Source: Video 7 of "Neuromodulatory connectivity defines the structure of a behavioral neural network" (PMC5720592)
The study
The authors genetically target neurons carrying receptors for the hormones ETH, Bursicon and CCAP, then silence, activate or image them to ask what they do in pupal ecdysis, a sequence of abdominal movements.

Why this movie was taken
It records neurons expressing the Bursicon receptor Rickets (Rk) in the ventral nerve cord (VNC). The nervous system was excised from a Drosophila pupa about 2 h before ecdysis, mounted dorsal side up and treated with 600 nM synthetic ETH1 peptide. Rk-Gal4 drives two copies of the calcium sensor GCaMP6s (brighter when calcium rises). Single panel, shown in false colour on blue; the colour key is not given, but warmer colours presumably mean stronger signal. Confocal, 20X objective, one thick optical section (about 150 µm), about 1 Hz, played at 50X. The caption gives 90 min in total, but the clip is labelled "Phase 1" (a period starting at the first calcium peak after ETH1) and may be an excerpt. The red arrow is the authors' annotation. No clock or scale bar.

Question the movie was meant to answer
How is calcium activity in these neurons distributed in space and time during this phase?

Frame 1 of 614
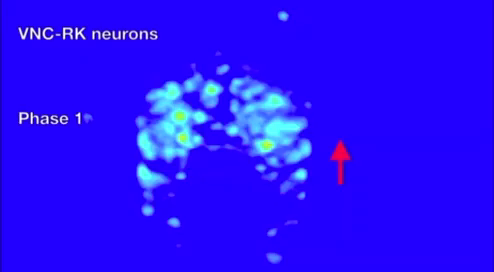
The ventral nerve cord is the fly's counterpart of a spinal cord, with thoracic and abdominal neuromeres arranged on either side of a midline, and here it works without muscles or sensory feedback; whether the brain is still attached is not stated. In the pupa, Inka cells normally release ETH, which acts on receptor-bearing central neurons, including peptidergic cells that secrete Bursicon and CCAP. Bursicon in turn acts through Rk, a G protein-coupled receptor that raises cAMP [PMC2942807], and so is thought to tune the circuits that generate abdominal movements. Bathing the cord in ETH1 replaces the natural hormone surge, and GCaMP6s reports whether Rk neurons are then recruited together, in sequence, or on alternating sides. In intact pupae, Phase 1 combines lifting of the rear abdomen with contractions that roll from rear to front and alternate between sides [PMC8331185]. Any such rhythm here must arise within the nervous tissue.

At this moment the Rk neurons show modest, uneven calcium: two roughly matching lateral groups flank a weak midline, and a few compact spots, probably somata, stand out above the rest. Neither side clearly dominates. The thick optical section merges cell bodies with neurites, and a single frame cannot separate resting calcium or reporter level from firing. The arrow probably marks the course of activity rather than the animal's front, because it points differently in the authors' Phase 2 and Phase 3 recordings, which appear to show the same cord in the same orientation.

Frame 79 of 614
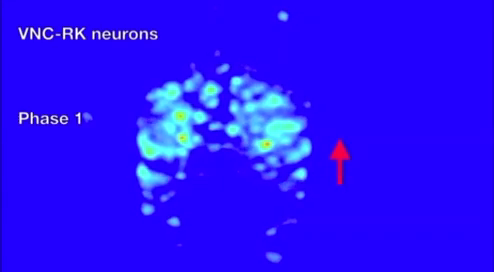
The Rk network is still near its starting level, with individual neurons or small clusters raising calcium slightly and at different times rather than as a population. The compact, probably somatic spot at the inner rear of one lateral group strengthens early and stays raised, while a patch at the outer edge of the opposite group climbs later and holds. Nearer that first spot, the outer edge of its own group brightens briefly and falls back, and a broader lateral patch rises only at the end. These shifts are small, and no wave crosses the cord, nor do the two sides alternate.

The sustained rises are probably slow shifts in excitability or internal calcium, since GCaMP6s reports single bursts as decaying transients. ETH1 may be acting directly on some Rk neurons that carry its receptor, or indirectly through peptidergic cells; spontaneous activity could look the same. Most spots barely change, so much of their brightness probably reflects reporter level or resting calcium.

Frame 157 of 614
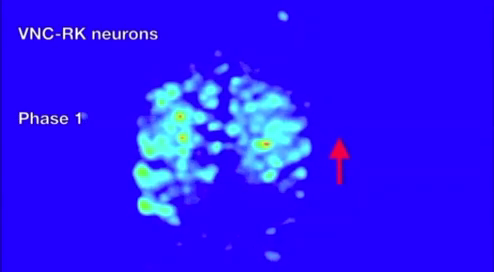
The Rk network has moved from scattered small rises to clear local recruitment, concentrated at the rear of the labelled field and stronger on one side. There, an inner strand brightens first and then a branch reaching toward the midline fills in, probably as calcium rises in neurites that already exist. A lateral cluster at the outer edge then flares, drops and rises again, while the one behind it climbs quickly from near background and stays high. Both clusters have extensions toward the midline, so they may be corresponding neurons in successive neuromeres, though the thick section cannot confirm this.

The opposite side joins more weakly: a rear spot there brightens, fades and recovers, and its surroundings fill in. The sides are therefore unequal, but do not alternate. The flare and recovery suggest bursting on top of a raised calcium level. ETH1-driven excitation, direct or relayed through peptidergic cells, could explain this spread, as could growing synaptic drive among Rk neurons. Forward neurons mostly hold steady, so no wave has crossed the cord.

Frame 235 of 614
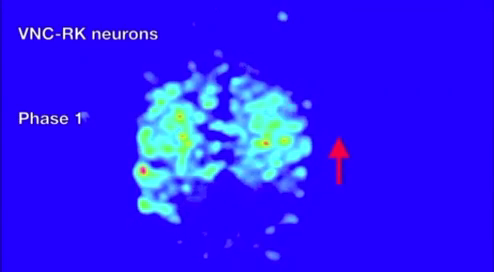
The Rk network now combines repeated bursts in a few neurons with a slower, wider rise on both sides. The rear lateral cluster that flared earlier surges, partly falls, surges again and eases, while the one behind it stays raised. During the first surge an outer spot on the opposite side flares, and as it fades a second outer spot farther forward rises and lingers. Activity therefore steps toward the front on that side, perhaps by recruiting neighbouring neuromeres in turn, though one such step proves little.

The second surge spreads more widely. A thin process outside the cord lights up, as it did more weakly in the first surge. The outer spot ahead of the cluster, tissue behind it and the far end of a midline bridge then rise almost together, while a second process shows briefly farther out. The inner spot ignites last, as the processes fade. The processes are probably axons in peripheral nerves carrying output, though their link to the cluster is unseen.

ETH1-driven excitability, reinforced by synaptic or peptide signals, could explain this spread. Recruitment is becoming ordered near the active cluster, but no wave crosses the whole cord and the sides do not simply alternate.

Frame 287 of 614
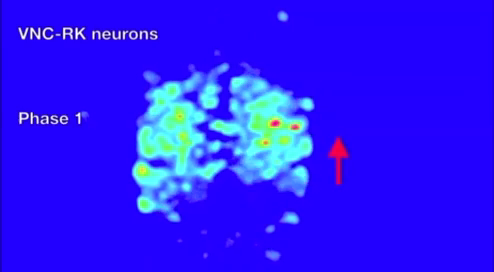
The Rk network's strongest activity now crosses the midline twice. As the rear lateral cluster's last surge dies away, a compact central spot in the opposite group flares strongly, together with a patch at its forward outer edge. About 48 frames later the same central spot flares again, at a similar level but this time with a compact spot at the outer edge. The same neuron or cluster therefore appears to burst recurrently, and the outer spots that join it vary.

The rear lateral site on this side stays at its starting level through both flares, so this central spot does not need a burst there to set it off. Its onset takes only a few frames, which suggests synaptic drive or an intrinsic burst; ETH1 or peptides it releases may have raised excitability, but diffusing hormone alone would not easily explain such local timing.

Between the flares the first side's rear cluster declines, recovers partly about ten frames before the second flare, then eases. Its inner spot flickers twice, the second time with that rebound. Two turns across the midline hint at a repeating handover but do not establish alternation. Most of the network holds steady, with no travelling wave.

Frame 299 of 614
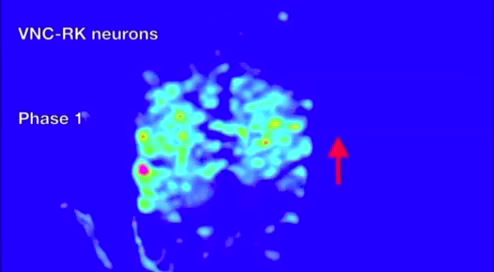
The rear lateral cluster of Rk neurons begins another strong burst, and activity swings back to its side as the forward pair in the opposite group winds down. The handover overlaps: the cluster is already climbing while the central member of that pair peaks, so this is not clean left-right alternation and may be two loosely coupled bursts.

As the cluster approaches its peak, the process outside the cord lights up again, followed by a second one farther out. This third pairing of surge and process strengthens the idea that these are axons carrying output, probably motor, through peripheral nerves, although the connection remains unseen.

Recruitment then widens. An outer spot just ahead of the cluster flares last, while tissue between it and its rear neighbour, an isolated spot behind the cord and the far end of a midline bridge also brighten. Shared synaptic drive within an ETH1-excited network could explain this. Because it spreads both forward and backward, it is not yet a directional wave.

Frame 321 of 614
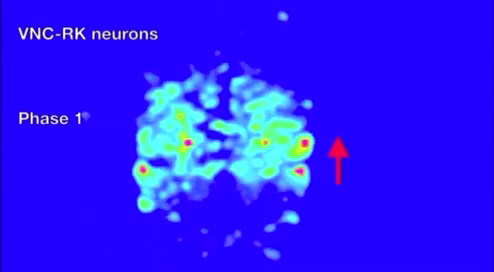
The Rk network passes its strongest activity across the midline, this time to what look like mirror-image partners. On the first side, the outer spot ahead of the rear cluster peaks briefly and fades. The peripheral processes and the isolated spot behind the cord fade too, while the cluster itself shrinks but stays raised. After a lull, two lateral clusters in the opposite group flare at levels roughly matching that pair, so they are probably corresponding neurons in the same neuromeres. Tissue between them and the midline also fills in.

The two members rise together within the time resolution, so no rear-to-front order is visible within this pair, unlike the rear-then-forward order just seen on the first side. The first to rise is the first side's inner spot, which is already bright a few frames before either member. Calcium in the pair cannot therefore be what starts it; shared input fits better, or the inner spot may help to excite the pair. The ETH1-exposed cord can generate this handover without sensory feedback, though regular alternation remains unproven.

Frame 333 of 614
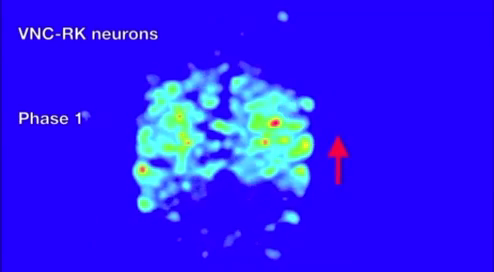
The Rk network carries its activity one step farther forward within the opposite group. The two lateral clusters that flared together now decline in near-parallel, and only when both are well down does the central spot ahead of them climb out of a slowly filling patch and ignite. A small spot at the forward outer edge brightens with it. The lateral pair, then this spot, makes a rear-to-front step that matches the arrow's direction.

The central spot is not a new recruit, however. It is the one that flared in the two earlier forward bursts, and the gap since its last onset, about 46 frames, is close to the one before. Both of those flares came while the pair was nearly silent. The spot's timing therefore does not depend on a burst in the pair, and may come from its own excitability or from a common rhythm that has now recruited the pair as well.

The first side's inner spot fades alongside the lateral pair, supporting shared drive, while its rear lateral cluster declines slowly but stays raised. The gradual declines probably reflect firing that tapers off, plus the sensor's slow decay. An ETH1-primed circuit could set such a rhythm, though its synaptic links remain unseen.

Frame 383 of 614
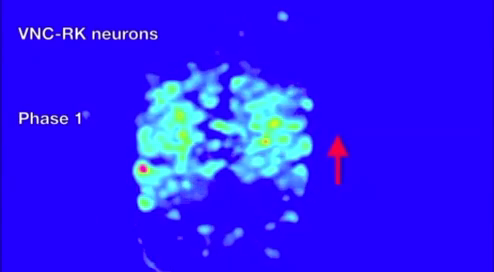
The Rk network falls back to weaker activity after its forward sequence, then its rear lateral cluster on the first side ignites again, so this neuron group behaves like a recurrent burster. The lull is not empty. The cluster first makes a small rebound, and as it fades the forward outer patch of its own group rises, followed by a brief, weak signal in a spot at the group's front edge. This is a low-level rear-to-front progression on the first side.

The opposite group's central spot then brightens weakly, about 44 frames after its last flare. Its beat is apparently kept but poorly expressed, and the lateral pair behind it rises only slightly.

The first side's inner spot flares as the rear cluster rebounds, then strengthens again while the cluster continues to decline. Both flares come with little activity in the opposite lateral pair, so the spot can be recruited without a strong burst there.

As the cluster surges again, a process outside the cord and an isolated spot behind it reappear, both absent or dim during the smaller rebound. Peripheral output may therefore require a stronger or broader burst. ETH1-raised excitability with recovery between bursts could sustain these cycles.

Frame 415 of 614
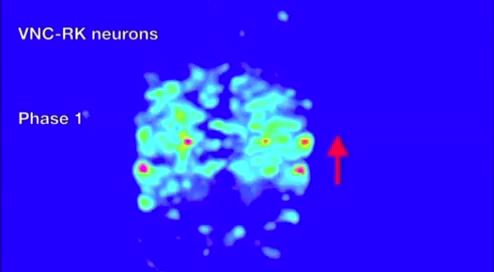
The Rk network repeats its earlier side-to-side sequence, strengthening the case for a recurrent motif rather than chance bursts. As the first side's rear lateral cluster peaks, the outer spot ahead of it brightens more modestly than before, the far end of a midline bridge lights up, and two processes outside the cord appear, then fade within moments. The forward outer patch of the same group brightens afterwards, so this side again tends to recruit from rear to front. The mirror-image lateral pair in the opposite group then flares, with tissue toward the midline filling in. Its two members rise together, so no order is resolved between them.

The first side's inner spot flares during its own side's surge, subsides, then reignites a few frames before the opposite pair, as it did at the pair's first burst. It therefore joins both halves of the cycle, and its lead favours shared input, or a role in exciting the pair, over drive from the pair.

The rear cluster stays high throughout, making this an overlapping handover rather than strict alternation. An ETH1-excited central circuit with slow recovery could explain the repetition.

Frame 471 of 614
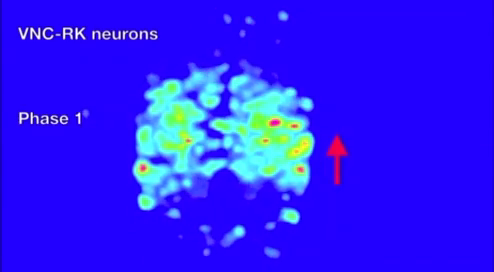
The Rk network now runs its sequence in repeating cycles, so forward recruitment looks like an organised rhythm. As the opposite group's lateral pair declines, the central spot ahead of it and a spot at the forward outer edge flare together. While they fade, the first side's rear cluster surges again with processes outside the cord. The lateral pair reignites only a few frames later, while that surge is still near its peak, so the two sides now overlap strongly. The pair then stays high, an inward neighbour of its forward member joins late, and the same forward spots follow once more.

The central spot has kept a steady beat: counting the weak one, its flares are about 44 to 50 frames apart. The pair is far less regular, so the beat is probably set upstream of it or within the forward neurons. The first side's inner spot fades and returns just ahead of the pair, favouring shared drive. An ETH1-primed central pattern generator, with recovery after each burst, could produce this without sensory feedback.

Activity also spreads beyond the forward spots. Tissue at the opposite group's forward outer edge brightens after them, and the first side's forward outer patch strengthens well after its rear surge, with faint spots in front of the cord joining.

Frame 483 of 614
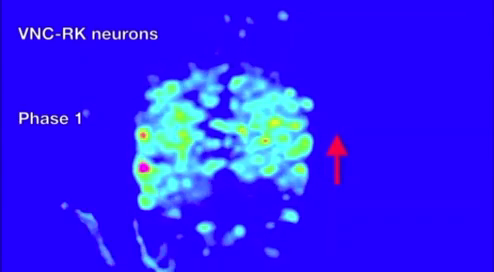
The Rk network hands activity from the forward spots of the opposite group back to the first side's rear lateral cluster, restarting the cycle. The lateral pair is already fading as the central spot and its outer companion peak and decline, the outer one faster. The rear cluster climbs steadily through their decay, so the overlapping handover recurs.

A process outside the cord fills in early in this surge, well before the outer spot ahead of the cluster flares, and a second process follows farther out. That delay suggests recruitment of additional output axons as the burst grows. Their gradual appearance probably reflects calcium accumulating during repeated firing, because spikes travel too fast to be resolved here. A spot behind the cord also brightens early.

The first side's inner spot fades with the opposite pair despite its own side's surge, so joining both halves is not obligatory. Delayed excitation within an ETH1-primed pattern generator fits this repeat, with recovery probably timing the next burst.

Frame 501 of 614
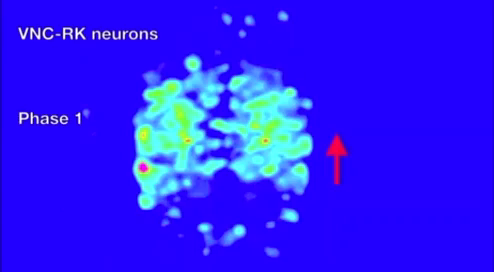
The Rk network carries this surge forward along its own side, reaching the front edge of the first group far more strongly than before. The rear lateral cluster stays high while the outer spot ahead of it peaks, the inner spot then rises modestly, and as the outer spot drops back, a forward outer patch and a compact spot at the front edge brighten together. The patch has risen late in earlier cycles too, about 50 frames ago most recently, but the front-edge spot showed only weakly once. This supports a rear-to-front order on the first side as well, probably through delayed excitation between neuromeres, though the jump could also reflect a separately timed input.

The inner spot's late rise corrects my last note: it does join this surge, with a delay, and the opposite lateral pair stays quiet.

The peripheral processes disappear before the clusters subside, the outer one, which appeared last, fading first. Output firing may therefore end early, while calcium clears faster from thin axons than from cell bodies. Faint spots in front of the cord also strengthen, perhaps neurites outside the main labelled field.

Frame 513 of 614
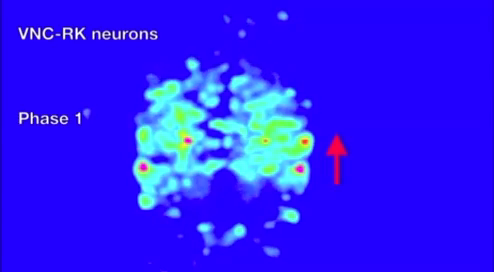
The Rk network hands activity back to the opposite group's lateral pair, completing another side-to-side cycle, and this time the order is resolved. The rear member climbs and ignites first, and its forward neighbour follows while the rear one is nearly at its peak. This supports delayed excitation between neuromeres, or inputs timed to arrive in sequence. Tissue from the pair toward the midline then fills in, probably their neurites or partner neurons.

The first side's inner spot again ignites before either pair member and stays high, so its lead is now a repeated feature. Shared input could explain it, and the spot could even help excite the pair, though no connection is visible.

The pair ignites while the first side's front-edge spot is still near its peak, and the forward spots fade only as the pair climbs. Its rear lateral cluster remains high, so the handover again overlaps, and activity at the first side's front does not keep the opposite pair silent. Faint patches at the rear of both groups brighten together late, hinting at a weaker bilateral component. The opposite group's central forward spots have not yet flared.

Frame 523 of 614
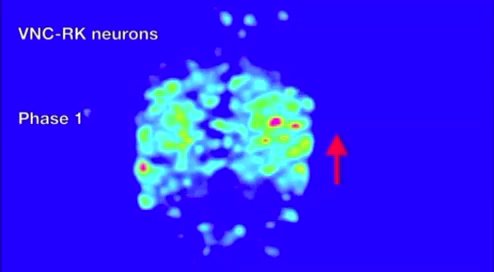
The Rk network completes the forward step that was still pending, adding another repeat of the opposite group's rear-to-front sequence. The lateral pair fades first, its forward member leading although it ignited second, so it has a shorter burst. Only as the rear member also drops do the central spot and its outer companion ignite abruptly and hold. Delayed excitation between neuromeres, or release from inhibition as the pair falls silent, could time this step. Neither is strictly needed, because the central spot flared twice before the pair ever burst and again falls about 50 frames after its last onset; the pair may simply be fitted into a beat the spot already keeps.

The first side's inner spot collapses with the pair, so although it started earlier, it probably shares input that ends with the pair's burst. The first side's rear cluster stays raised.

Recruitment is broader than the two hot spots: tissue around them, the forward outer edge and patches near the front midline brighten too. Two spots in front of the cord also strengthen, as they did in the first side's forward phase, so they may be neurites serving both sides.

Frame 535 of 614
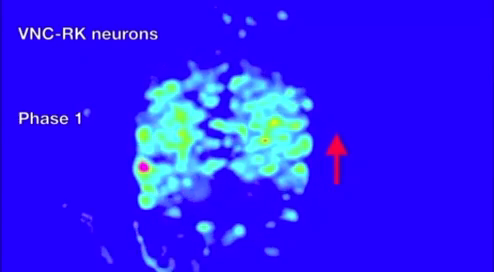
The Rk network ends the opposite group's forward phase and begins another burst on the first side, so the cycle restarts at the rear again. The forward outer spot fades first and its central companion more gradually, while the surrounding tissue and the two spots in front of the cord dim with them. This shared decline supports my guess that those front spots are neurites tied to the forward phase.

As the central spot loses its last strong signal, the rear lateral cluster enlarges and a process outside the cord appears abruptly, followed shortly by another farther out. Tissue between the cluster and its rear neighbour, a faint patch toward the midline and a spot behind the cord also brighten. The cluster's brightest area about doubles, as it does whenever the processes return, whereas a level that is merely high has not lit them. The axons may therefore mark a fresh burst rather than the amount of calcium already present. The outer spot ahead has not yet flared, consistent with delayed forward recruitment in an ETH1-primed circuit.

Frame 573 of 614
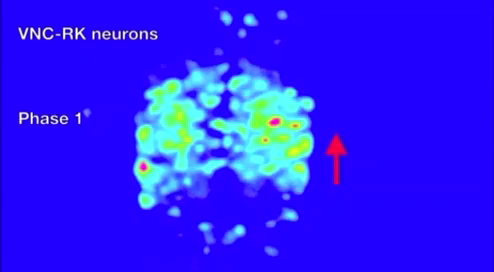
The Rk network runs through a full cycle, keeping its forward order while individual bursts vary in strength and the sides overlap. On the first side, the outer spot ahead of the rear cluster flares as the peripheral processes fill out, and the inner spot flares as they fade. The processes vanish before the outer spot has fully subsided, and the forward outer patch then brightens modestly. After only a brief dip, the inner spot and the rear cluster rise again, and the opposite group's rear lateral member ignites with them; the spot ahead of the cluster flickers and a trace of the process returns. For this moment both sides burst together. The pair's forward neighbour rises more weakly and later, then the central spot and its outer companion flare abruptly as the rear member and inner spot fall.

The central flare again keeps its interval, about 50 frames, despite the weak forward member and the overlap, so its timing is more dependable than the bursts before it. The forward member is still raised at this handover, making release from its inhibition less likely. Variable recruitment within an ETH1-primed circuit that keeps a common beat fits better. The spots in front of the cord strengthen again in this forward phase.

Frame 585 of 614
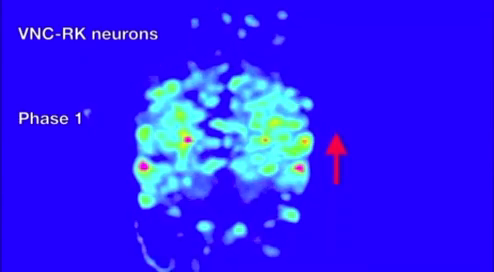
The Rk network overlaps bursts on its two sides, so side-to-side timing is looser than the rear-to-front order. The opposite group's outer forward spot fades first and its central companion afterwards. As that central spot loses its peak, the first side's inner spot ignites and a process outside the cord on that side appears, marking another burst near the rear lateral cluster, which has stayed high. Instead of a lull, the opposite rear lateral member then ignites, its forward neighbour follows, and the first side's outer spot ahead has not flared.

The inner spot again leads the opposite pair, favouring shared input or a role in exciting it. Each side probably has its own ETH1-primed, rear-to-front circuit, with coupling that usually offsets them but does not enforce alternation. Spots behind the cord and faint patches at the rear of both groups brighten together, strengthening the hint of a bilateral component. A brief common drive to both sides could also explain this.

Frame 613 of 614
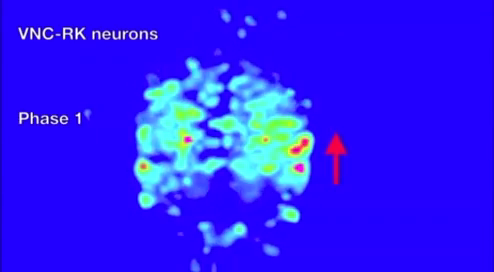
The Rk network ends the clip with overlapping bursts on both sides. The opposite pair's first burst falters: its forward member drops back, while the rear member and the first side's inner spot dip slightly. Around the same time the first side's forward outer patch and front-edge spot brighten, although the outer spot behind them never flared, so that step can apparently be skipped. The pair and inner spot then recover together while those forward sites are still bright, the forward member exceeds its earlier level, and its inward neighbour ignites last.

The dip and the forward phase coincide, but the forward member begins falling just before those sites rise and recovers before they fade. In the earlier cycle the pair ignited while the front-edge spot was near its peak. Crossed inhibition from the forward sites is therefore unlikely to be the main cause; a brief dip in input shared by the pair and the inner spot fits better.

The peripheral process vanished early while the first side's rear cluster declined only gradually, and a strand behind the cord filled in and persisted. The opposite central spot has not flared when the clip ends, leaving this cycle unfinished.

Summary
Bathed in ETH1, Rk neurons in the excised nervous system moved from scattered activity to a recurring, centrally generated rhythm, without muscles or sensory feedback. No clock is shown, so times are frame numbers. At one acquired image per movie frame, 614 frames would be about 10 min, but this is unconfirmed: playback at 50X may place about two images in each frame, doubling every time.

Calcium was modest and uneven until about frame 79, then rose at the rear by 157, more strongly on one side. A rear lateral cluster burst from about 173, and by 213 its surge spread to the outer spot ahead, a midline bridge and processes outside the cord. A central forward spot on the other side then flared at about 239, 287 and 333, weakly at 377, and again at 423, 471, 521 and 571, so its cycle was 44–50 frames. The opposite lateral pair joined from 321, and first-side bursts overlapped it increasingly. The last cycle was unfinished at 613.

A central pattern generator, primed by ETH1 directly or through peptidergic cells, probably explains this. Processes outside the cord, probably output axons, lit up with most strong first-side bursts.

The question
The movie answers partly. Activity was distributed across both sides but concentrated in a few recurrent clusters, and tended to run from rear to front, in the arrow's direction. The arrow points sideways or the other way in the authors' Phase 2 and 3 recordings, which appear to show the same cord, so it probably marks the course of activity. Frames 299 and 321 show the two sides' turns, 333 and 523 the forward step, and 501 forward recruitment on the first side. The sides often took offset turns, but overlap at 439, 557 and 585 argues against strict alternation. In intact pupae, Phase 1 combines a rear lift with rear-to-front contractions that alternate sides [PMC8331185], and pre-ecdysis contractions recur about every 59 s [PMC8716061]. The pattern here is broadly similar, but the link to movement is not shown.

Left unclear are cell identity, segment and fine order within the thick section. The brightest cluster often reaches the top of the display scale, hiding its true peaks. One preparation, shown as what may be an excerpt without an untreated control, cannot establish that ETH1 caused the rhythm or how general it is.

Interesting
1. The first side's inner spot led the opposite lateral pair by about 2–4 frames at each of the pair's clear ignitions (321, 415, 439, 507, 557, 585). It could share the pair's input or help excite it. I am fairly confident of the lead, but not of the cause. Single-cell labelling, then silencing or photoactivating it while imaging the pair, would test this.

2. Processes outside the cord appeared early in first-side bursts and vanished before the clusters subsided (477–501, 533–547). Output may mark a fresh burst, or thin axons may simply clear calcium faster. Confidence is moderate. Nerve recordings during imaging, with a motor neuron marker, would distinguish these.

3. The central forward spot kept its beat of 44–50 frames even when the lateral pair behind it was silent (239, 287) or weak (377). It may therefore carry, or sit close to, the rhythm's clock rather than follow the pair. Confidence is moderate, from one preparation. Silencing the pair, or the central spot, while imaging the other would test it.

